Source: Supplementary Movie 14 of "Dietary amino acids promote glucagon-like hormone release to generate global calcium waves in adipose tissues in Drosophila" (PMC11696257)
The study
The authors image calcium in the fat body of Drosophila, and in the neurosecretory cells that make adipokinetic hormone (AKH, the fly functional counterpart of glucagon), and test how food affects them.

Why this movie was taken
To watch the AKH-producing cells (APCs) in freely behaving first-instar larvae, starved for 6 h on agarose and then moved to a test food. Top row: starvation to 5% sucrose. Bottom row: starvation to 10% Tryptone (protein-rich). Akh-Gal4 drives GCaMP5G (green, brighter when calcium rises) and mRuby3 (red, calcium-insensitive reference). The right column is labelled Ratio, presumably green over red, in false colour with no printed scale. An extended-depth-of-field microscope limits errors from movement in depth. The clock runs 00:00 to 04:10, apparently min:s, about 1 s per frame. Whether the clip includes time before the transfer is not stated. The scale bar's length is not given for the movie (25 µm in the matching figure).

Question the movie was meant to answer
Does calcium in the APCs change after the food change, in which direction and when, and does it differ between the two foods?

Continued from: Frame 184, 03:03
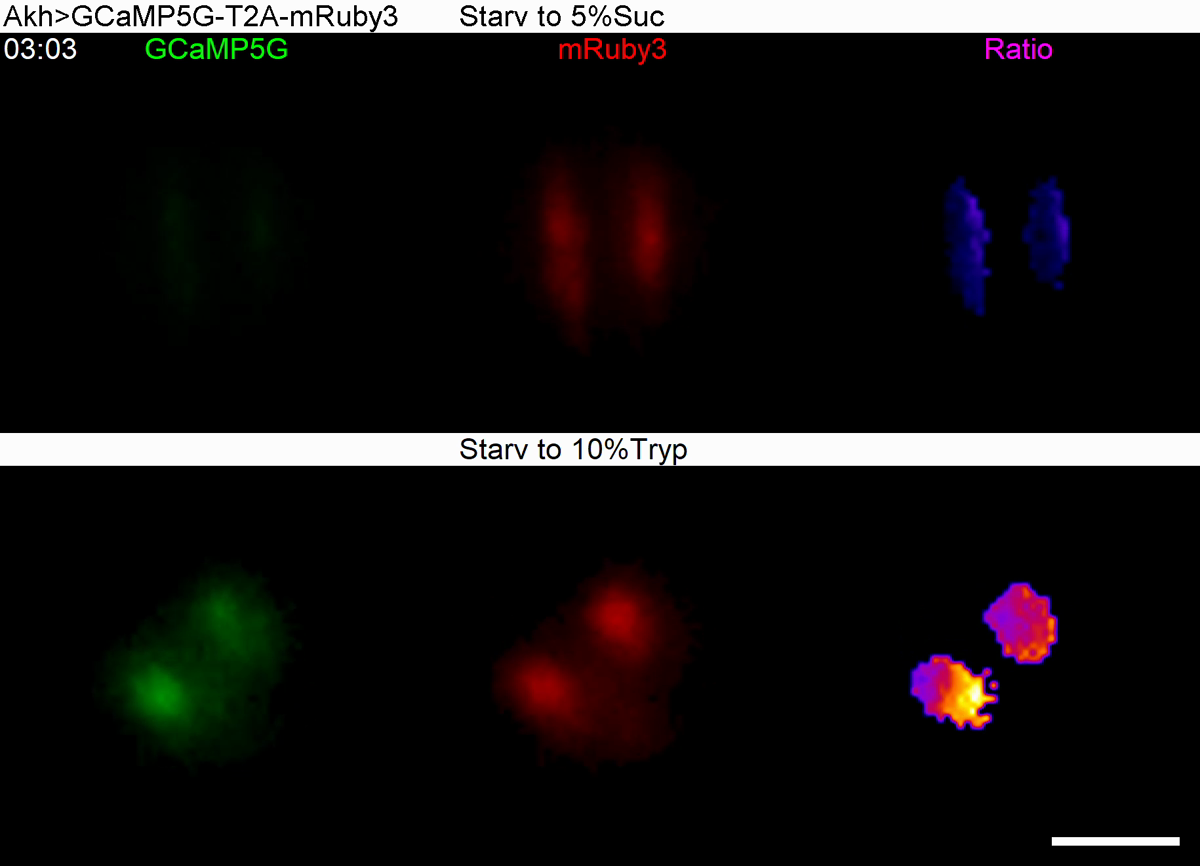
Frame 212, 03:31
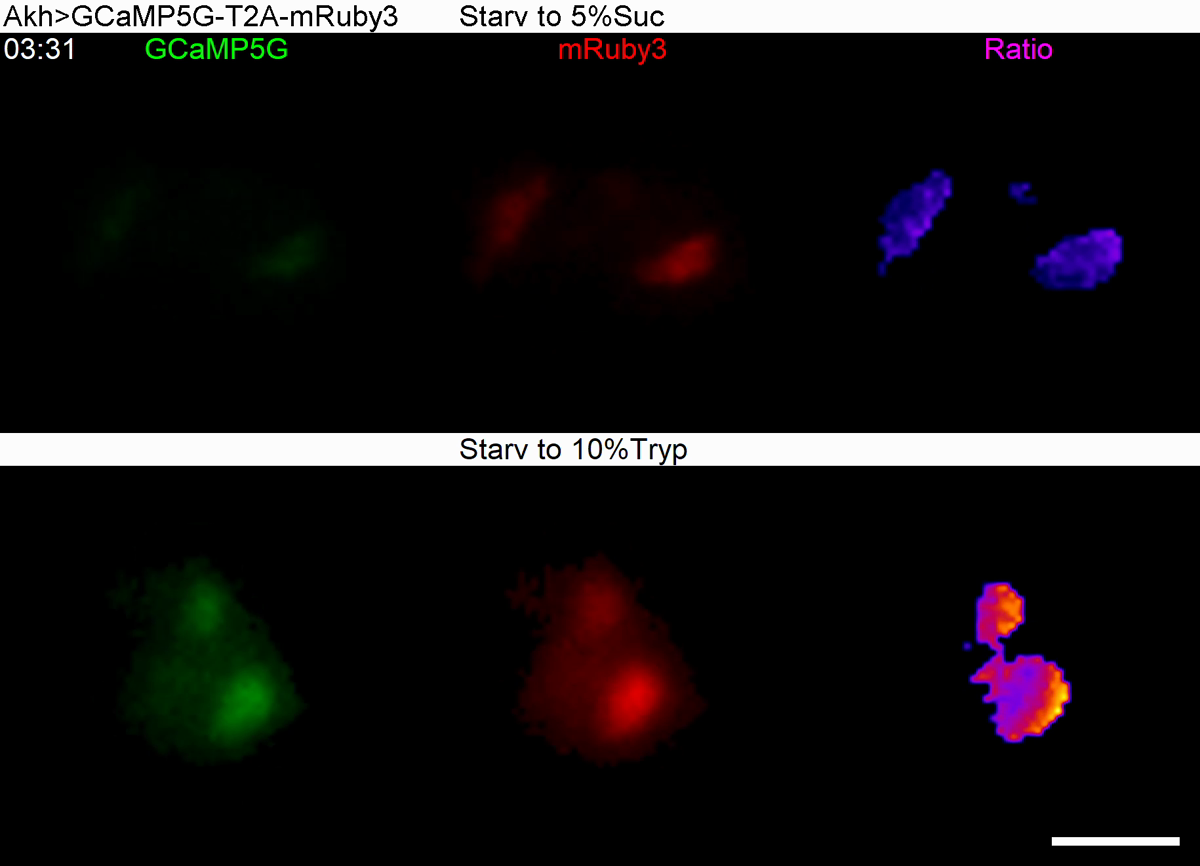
The tryptone larva's AKH cells let calcium sag and then bring it back in an irregular way, so the raised level is less steady than it looked. They are still raised at 184–187 s. At 188 s the one measurable lobe reads low to moderate as mRuby3 jumps, which deepens the apparent dip, but dimmer GCaMP5G and low readings at 191 and 195 s support some clearance. The ratio is then high at 196–197 s, moderate at 198–200 s, and near the top of the scale in both lobes at 205 s and across the merged lobes at 206 s. GCaMP5G brightens from 204 to 206 s as mRuby3 gains less, so calcium probably did rise. At 207 s both reporters smear to almost nothing, so that low ratio says nothing about calcium; the cells read high again at 209 s and moderate at 210–211 s, with the highest values along one edge. Repeated calcium entry, possibly amino acid-driven, still fits.

The sucrose larva's AKH cells stay suppressed. GCaMP5G is slightly clearer in one lobe at 211 s, too little to call recovery after nearly 140 s of low calcium.

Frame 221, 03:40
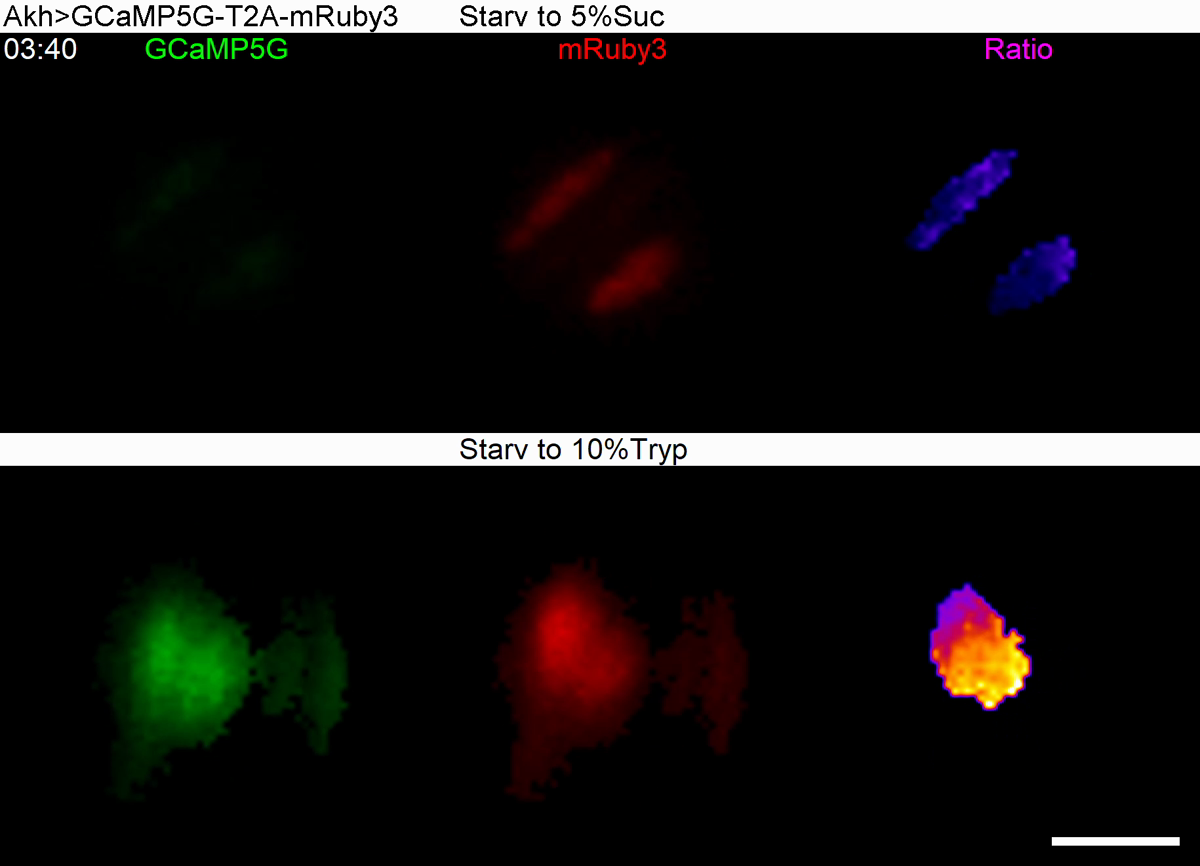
The tryptone larva's AKH cells drive calcium back up from the moderate level at 211 s, so that reading was a lull. The ratio climbs over about 3 s to high across most of one lobe at 214 s, and both lobes are high at 217 s, one of them almost evenly, which edge misalignment cannot explain. One lobe then reads moderate at 218 s while its partner stays high, too brief to show independent firing. By 220 s GCaMP5G is brighter than at 211 s without stronger mRuby3, supporting a real rise. The lobes are merging, however, so the low-to-high gradient could be two unequally active lobes or displaced channels. Repeated calcium entry, possibly amino acid-driven, with incomplete clearance between bursts still fits.

The sucrose larva's AKH cells stay suppressed: the slight GCaMP5G signal at 211 s did not grow, and by 220 s it is barely visible while mRuby3 remains clear in both lobes. Low calcium has now lasted nearly 150 s, consistent with sugar holding excitability down.

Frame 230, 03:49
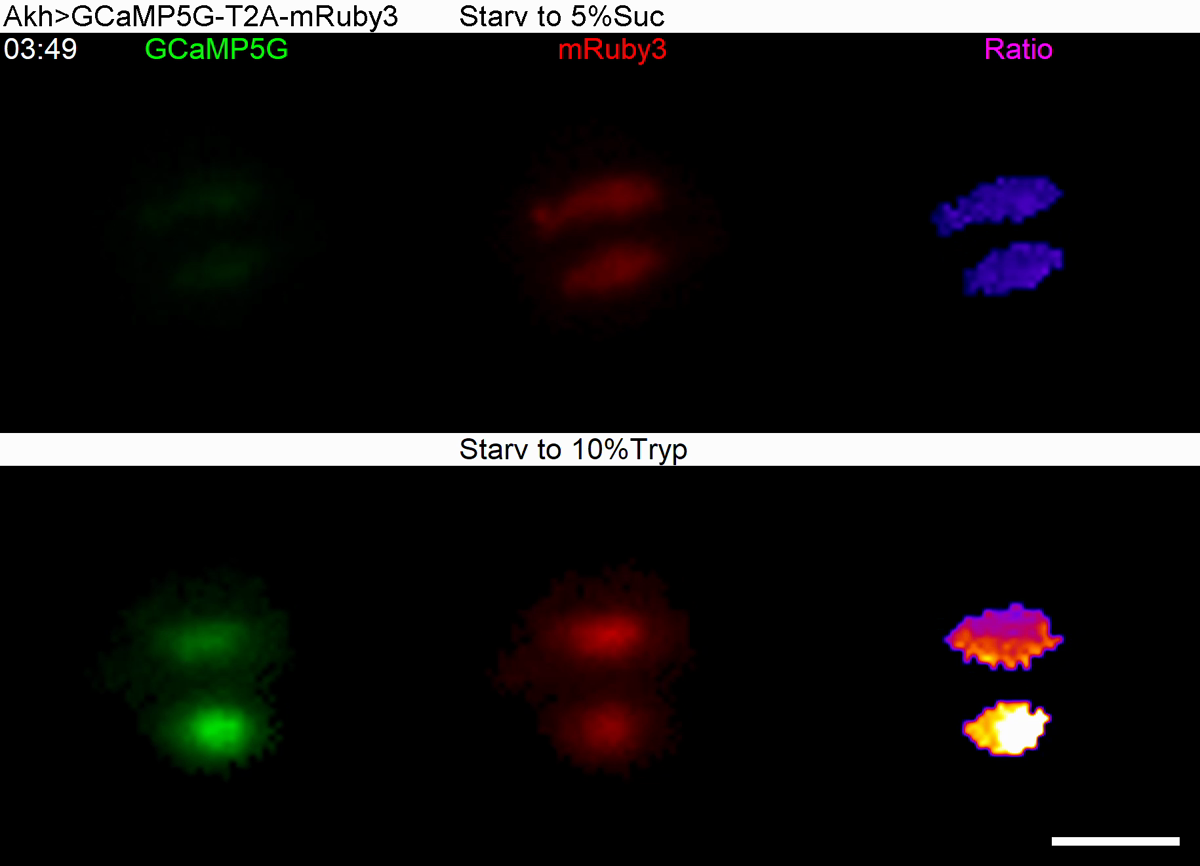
The tryptone larva's AKH cells keep fluctuating on a raised calcium level. Both lobes read moderate at 223 s, are high for three seconds from 224 to 226 s with parts at the top of the scale, and are moderate again at 227–228 s. GCaMP5G brightens only slightly at 224 s while mRuby3 drops by over a quarter, so part of that peak is probably movement or focus. The 228 s reading is nearly even across the merged lobes, so misalignment cannot account for it, and it sits well above the early low level. At 229 s one lobe jumps to the top while its partner stays moderate. GCaMP5G is much brighter in the high lobe although its mRuby3 is no stronger, so the lobes probably do differ in activity, perhaps through unequal responses to a shared, possibly amino acid-driven input. Small shifts between channels still shape the gradients within each lobe, and one second cannot establish independent firing.

The sucrose larva's AKH cells stay suppressed. One lobe's slight elevations at 224 and 228 s come with dim mRuby3, and both lobes are evenly low by 229 s, about 155 s after calcium fell.

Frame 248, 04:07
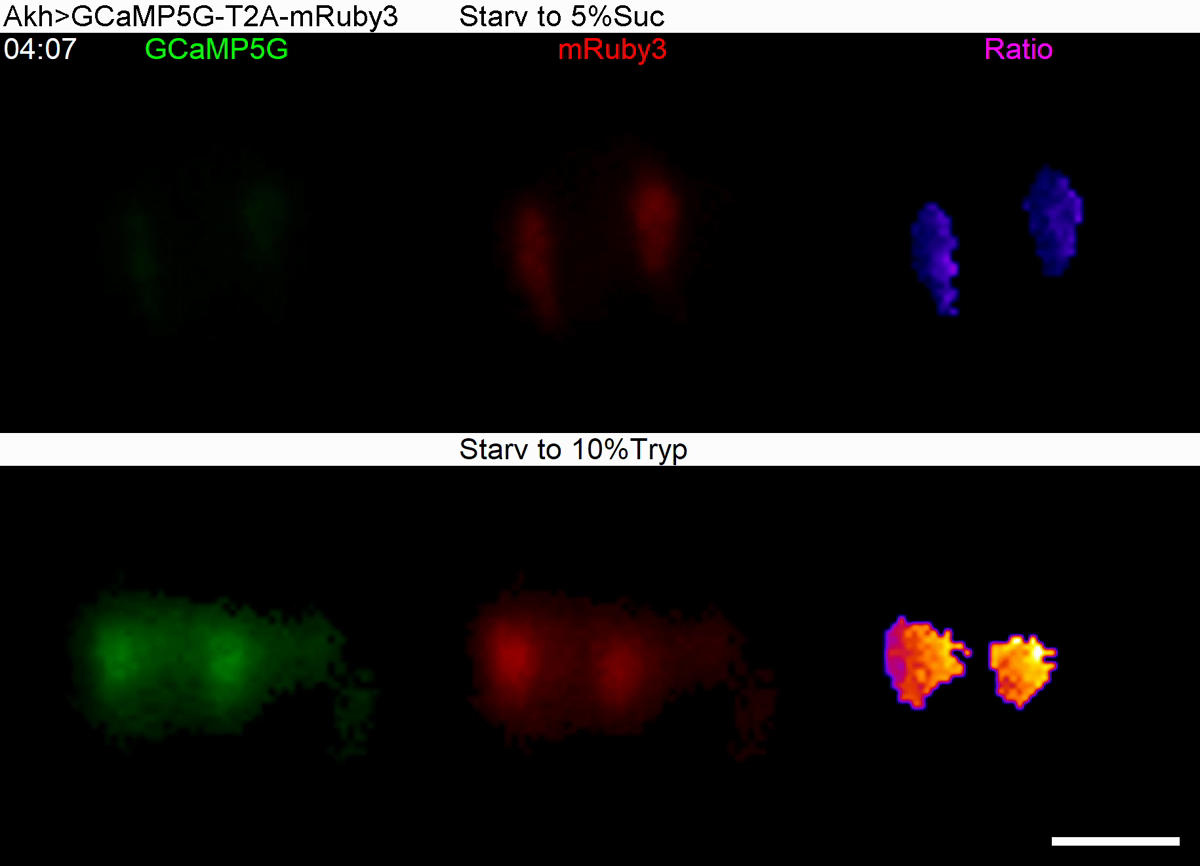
The tryptone larva's AKH cells pass through a lower stretch and then enter the strongest sustained rise so far. After 229 s the ratio swings, high across the merged lobes at 231 and 233 s and low to moderate at 232 s, then settles at moderate to low from 234 to 243 s. Strong mRuby3 at 238 and 243 s probably deepens those troughs, but at 238 s GCaMP5G also dims, so some clearance is likely. At 244 s both lobes are high and remain above their recent level through 247 s. Part of the sudden step comes from mRuby3 falling by about 40% from 243 s, but compared with 241 s GCaMP5G is about 70% brighter with mRuby3 only slightly weaker, which supports real calcium entry, probably from a shared, possibly amino acid-driven input. Blurring at 247 s makes its exact level uncertain. The strong lobe difference at 229 s did not last, which weakens the case for unequal activity.

The sucrose larva's AKH cells stay suppressed while it turns repeatedly, with mRuby3 clear and GCaMP5G barely visible. Movement alone therefore does not raise low cells to a high ratio. Low calcium has lasted about 170 s, consistent with sugar-driven inhibition, though one larva per food cannot prove it.

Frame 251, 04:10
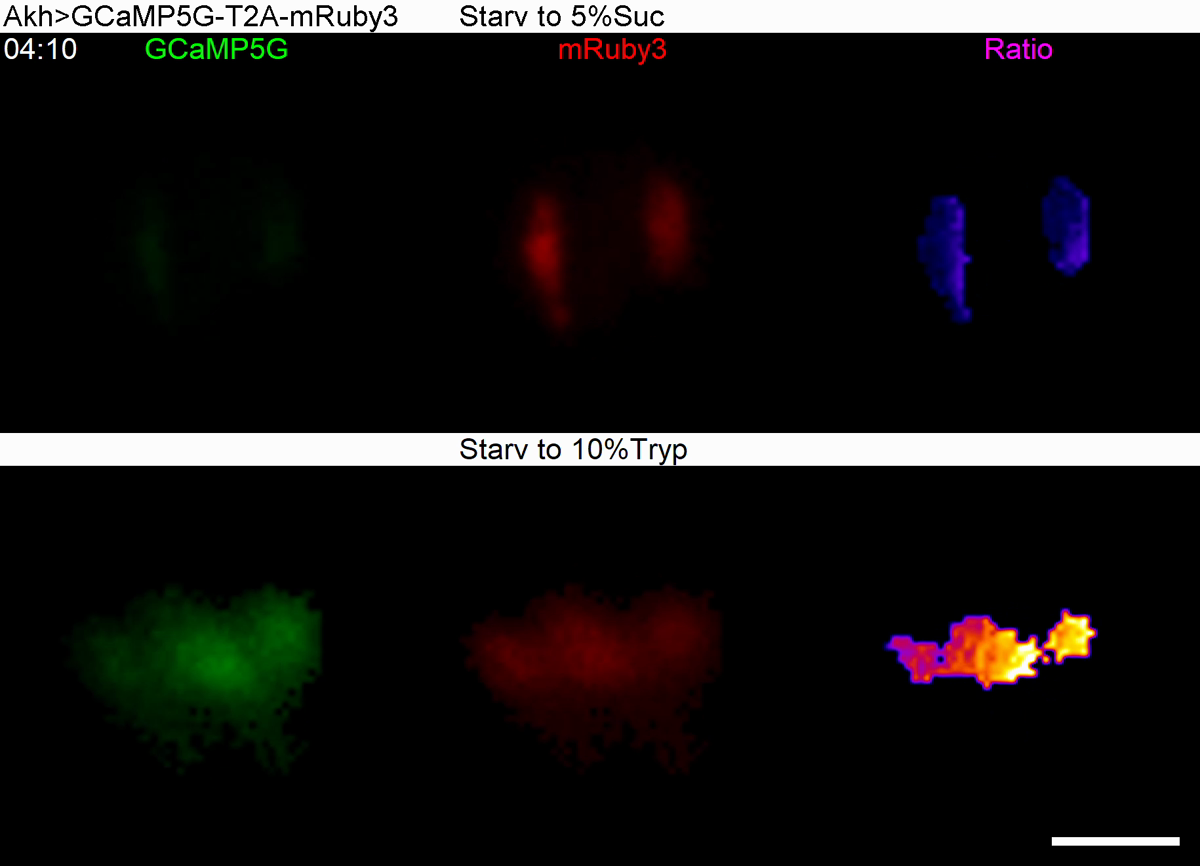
The tryptone larva's AKH cells carry the rise to the end of the movie, making it the longest and highest here: both lobes stay high at 248–249 s. GCaMP5G overall is no brighter than at 247 s while mRuby3 is about a fifth weaker, so the extra height of the ratio need not mean that calcium rose further. The top values follow one edge of one lobe, where misalignment adds to them. At 250 s the lobes smear and merge, so that gradient says little about individual cells.

The sucrose larva's AKH cells stay suppressed; one lobe's slight rise at 248 s is gone a second later.

Overall, calcium on sucrose slid from the start, halved between about 60 and 74 s, recovered a little, and fell again near 150 s to about a quarter of the early ratio, where it stayed. On tryptone it stepped up at about 50–54 s to nearly twice its early level and remained raised, with irregular peaks. Sugar inhibition and amino acid excitation would explain this, and would favour AKH release on protein, though release was not imaged. The larvae's different early activity, despite equal starvation, shows why one animal per food cannot settle it.

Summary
AKH cells are neuroendocrine cells that turn nutrient state into hormone output. In dissected glands, low sugar raises their calcium and high sugar lowers it (PMC8733639), and AKH mobilises fat-body stores. Here both larvae had fasted for 6 h, yet their cells began differently. The sucrose larva's cells fluctuated from a higher ratio, while the tryptone larva's stayed mostly low. On sucrose, calcium fell in stages: a slow slide over the first minute, a halving between about 60 and 74 s, a partial recovery from 79 s to a low plateau, and a second drop near 146–150 s. The ratio then held at about a quarter of its early value to 250 s, while mRuby3 persisted. On tryptone, calcium stepped up at about 50–54 s to nearly twice its early level and stayed raised on average, with irregular peaks and brief sags. The last rise, from 244 s, was the longest and highest. Sugar probably reduced excitability and amino acids probably promoted calcium entry, directly or through other signals. Larval movement and channel misalignment distort single peaks, and hormone release was not imaged.

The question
The movie answers partly. Calcium changed in opposite directions: down on sucrose, gradually and in two steeper steps, and up on tryptone in one step at about 50–54 s. The difference between 45 s and 183 s shows it well: the sucrose larva's GCaMP5G nearly disappears while mRuby3 remains clear, whereas the tryptone larva's GCaMP5G brightens with no stronger mRuby3. At matched mRuby3 brightness the tryptone ratio is still about 1.7–1.8 times its early value, so pose and reporter amount do not explain the rise; and since GCaMP5G rose there, bleaching is an unlikely cause of the sucrose fall. Direction is therefore clear in these two larvae. Timing relative to food is not, because the transfer time is unstated. Cause is not established either, with one larva per food, unequal starting activity and no food-free control.

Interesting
1. Both lobes of the sucrose larva quietened over the same stretches, in a staged fall lasting about 150 s. A slow slide with steeper steps could reflect sugar building up and being sensed by the cells, or successive inhibitory inputs. The fall is well supported; its mechanism and the meaning of the steps are guesses. Sucrose against a non-nutritive sweetener, with gustatory neurons silenced or AKH-cell potassium channels disrupted, would separate these.

2. The tryptone larva's cells stayed raised, but whether they truly pulse is open. Most peaks last one to three seconds, and the ratio scatters by about a fifth from second to second in both larvae, even in the quiet sucrose cells, so many peaks may be movement. The step up and the last rise from 244 s are firm; individual bursts and lobe leads are not. Immobilised, cell-resolved imaging would show whether there are bursts, and gap-junction knockdown or severed inputs whether the lobes share them.

3. Equally starved larvae started with different calcium levels. This could mean intermittent firing during fasting, different remaining reserves or food already sensed; the sucrose ratio was already falling early on. I am fairly sure of the difference, but not its cause. Long pre-transfer recordings in many larvae, paired with haemolymph sugar measurements, would test it.

